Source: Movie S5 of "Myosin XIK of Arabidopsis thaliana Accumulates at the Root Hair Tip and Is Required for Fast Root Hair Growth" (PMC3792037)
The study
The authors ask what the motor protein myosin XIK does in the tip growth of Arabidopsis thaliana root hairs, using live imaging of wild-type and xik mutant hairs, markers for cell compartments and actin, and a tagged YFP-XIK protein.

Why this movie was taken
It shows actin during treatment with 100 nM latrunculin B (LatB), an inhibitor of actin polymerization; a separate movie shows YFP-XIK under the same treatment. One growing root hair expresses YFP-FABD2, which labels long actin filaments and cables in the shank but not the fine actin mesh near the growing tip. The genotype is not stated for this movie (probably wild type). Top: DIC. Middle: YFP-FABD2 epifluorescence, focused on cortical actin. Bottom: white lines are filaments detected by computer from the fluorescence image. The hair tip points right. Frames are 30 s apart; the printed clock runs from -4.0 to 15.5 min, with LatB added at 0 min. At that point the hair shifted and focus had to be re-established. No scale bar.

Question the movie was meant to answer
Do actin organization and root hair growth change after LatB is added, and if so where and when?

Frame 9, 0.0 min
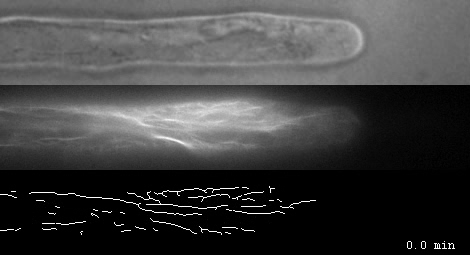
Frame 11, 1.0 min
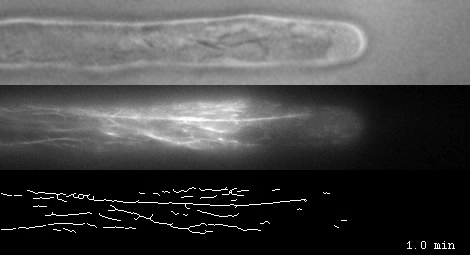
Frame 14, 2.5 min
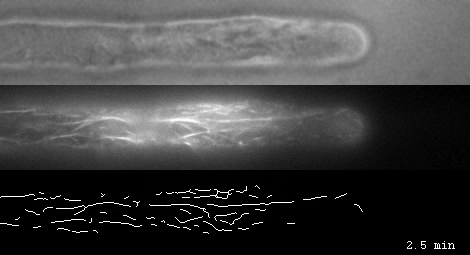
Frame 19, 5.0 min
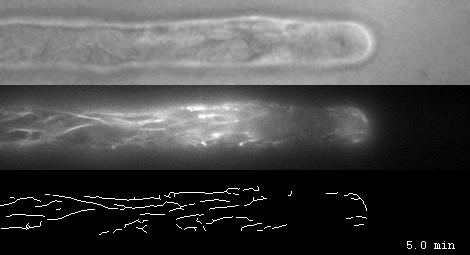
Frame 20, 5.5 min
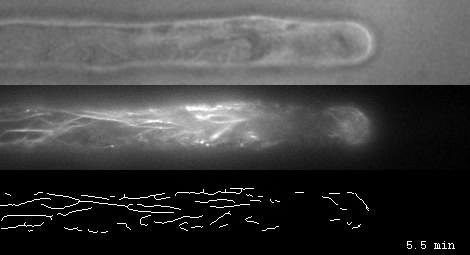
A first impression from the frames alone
Apical dome gains YFP-FABD2 signal and resolvable filaments under an actin polymerization inhibitor, while growth continues. Seen: diffuse dome signal rises from about 1 min after LatB, a rim and short curved filaments resolve by 3.5-5 min, and the notes put the level at about twice the pre-drug value. The zone just behind does not brighten and loses its cables. Known: LatB sequesters monomers and should hit fast-turnover apical actin first, and this probe normally misses the fine apical mesh. Inference: the mesh may collapse or bundle into filaments the probe can bind, or probe freed by lost subapical filaments may bind surviving apical ones. The rise comes minutes before the stall, so it may report an early remodelling step, not a result of arrest. The refocus at 0 min weakens the onset, but the gain continues for minutes after it.

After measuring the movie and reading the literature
Root hair tip gains actin-probe signal under latrunculin
In the one filmed root hair, a drug that blocks actin assembly makes actin-probe signal and short filaments appear in the tip while it is still growing, and the authors already show, plot and interpret this.

Tests this movie cannot give come first: no solvent control, no free fluorophore in the same cell and no z-stack exist, and only one hair with this probe and drug is available (1 of 1). What follows is an observation on that hair.

A growing Arabidopsis root hair shows little YFP-FABD2 in its dome. The first reader said the dome brightens and short filaments resolve soon after latrunculin B, while growth continues. The pixels agree. Dome signal was 40 just before the drug, 53 at 1 min, 77 at 3.5 min and 92 at 5 min, then levelled off; fine texture rose about fourfold. Extending the pre-drug drift would give only 56. The tip advanced 2.15 px/min from 0.5 to 4.5 min, against 2.10 before, then slowed to 0.39. The rise precedes the stall. Streaks and a rim are visible by eye.

Some measurements weaken the account. The dome was drifting up before the drug. The zone behind fell from 85 to 61, but it had climbed from 65 shortly before, and most of the fall is one step at the refocus. Untreated hairs in the control movie show distal rises of 0-16% in a minute. The refocus may therefore explain part of the first step. It does not readily explain the further rise of 9.7 units/min over 2-5 min with a nearly steady shank. YFP-XIK under the same drug and a refocus fell in the dome; that is one hair and a different protein, not a cytosolic control.

The best reading is that filaments the probe can bind appear in the dome as the fine apical actin is disturbed. The filaments are seen; the loss of the mesh, new assembly, bundling and probe transfer are untested. The signal budget leaves transfer from the shank open. Later, a vacuole fills the dome and the filaments ring it.

The source paper reports all of this. Its text describes short apical filaments and a general signal increase in 10 of 10 cells, and infers loss of the mesh. Figure 6 shows the filaments, the dim gap, kymographs and the same rising curve; Figure 3 shows the dim untreated dome. The nearest other paper saw FABD2 fade at the apex under 10 nM latrunculin B for 10 min; dose or timing may explain the difference (inference). The observation is real, but it is the movie's own published result.

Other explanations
1. Refocus or shift artefact. For: hair moved at 0 min, shank texture sharpened, most subapical loss is in that one step, dome already drifting up. Against: the steady rise over 2-5 min; even an 8 px blur of the 5 min frame leaves a bright dome (2D blur only, not a true defocus test). Sole cause about 8%; part of the first step likely.
2. Freed or moved probe binds surviving apical filaments. Integrated signal (thousands), 0.5-1 to 4-5 min: dome +48, 40-110 px -19, 110-200 px -65. So the near subapex lost too little alone, but the shank loss could cover it; that shank had gained 74 at the refocus, so the budget is not clean. Not excluded, about 17%.
3. More cytoplasm or free probe in the dome. For: early gain is partly diffuse. Against: filaments resolve, and a vacuole enters the dome in DIC from about 5 min. S4 YFP-XIK falls but is not a free cytosolic marker. About 5%.
4. Result of growth arrest. Against: in 1 of 1 hair the rise comes while the tip grows 2.15 px/min. Growth ends as the plateau begins, so a shared cause is possible. The ring after about 10 min surrounds the vacuole and is a separate, later stage.

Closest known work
PMC3792037 (source, opened): same hair, same result, plotted and interpreted. Nothing substantive is left as new.
PMC2694364 (opened at passages): nearest other paper; Arabidopsis root hairs, GFP-FABD2, 10 nM LatB for 10 min. Thick shank filaments stay, as here, but fine filaments disappear and apical FABD2 fluorescence "trailed off", opposite at the apex; dose is tenfold lower. In the same paper 100 nM jasplakinolide increased GFP next to the plasma membrane.
PMC6258422 (opened at passages): pollen tubes, 100 nM LatB for 30 min, phalloidin, filaments depolymerized; other cell and much later time.
PMC4287052 (opened at passages): reference-list hits only.
PMC3871054 (abstract only): ark1 and agd1 mutants have bundled F-actin to the extreme root hair apex.
Refs 48 and 49 of the source were not opened.

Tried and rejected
First tip tracker failed in frames 37, 38 and 40, replaced by a bright-rim tracker. First S4 tracker failed from frame 15, redone. Global gain, bleaching, horizontal drift and saturation were rejected as causes. Simple transfer from the near subapex alone was not supported after the refocus. My first wording, that the subapex clearly empties, was narrowed because its pre-drug level had been climbing. S1, S3 and S6 were not opened: other markers, no LatB.

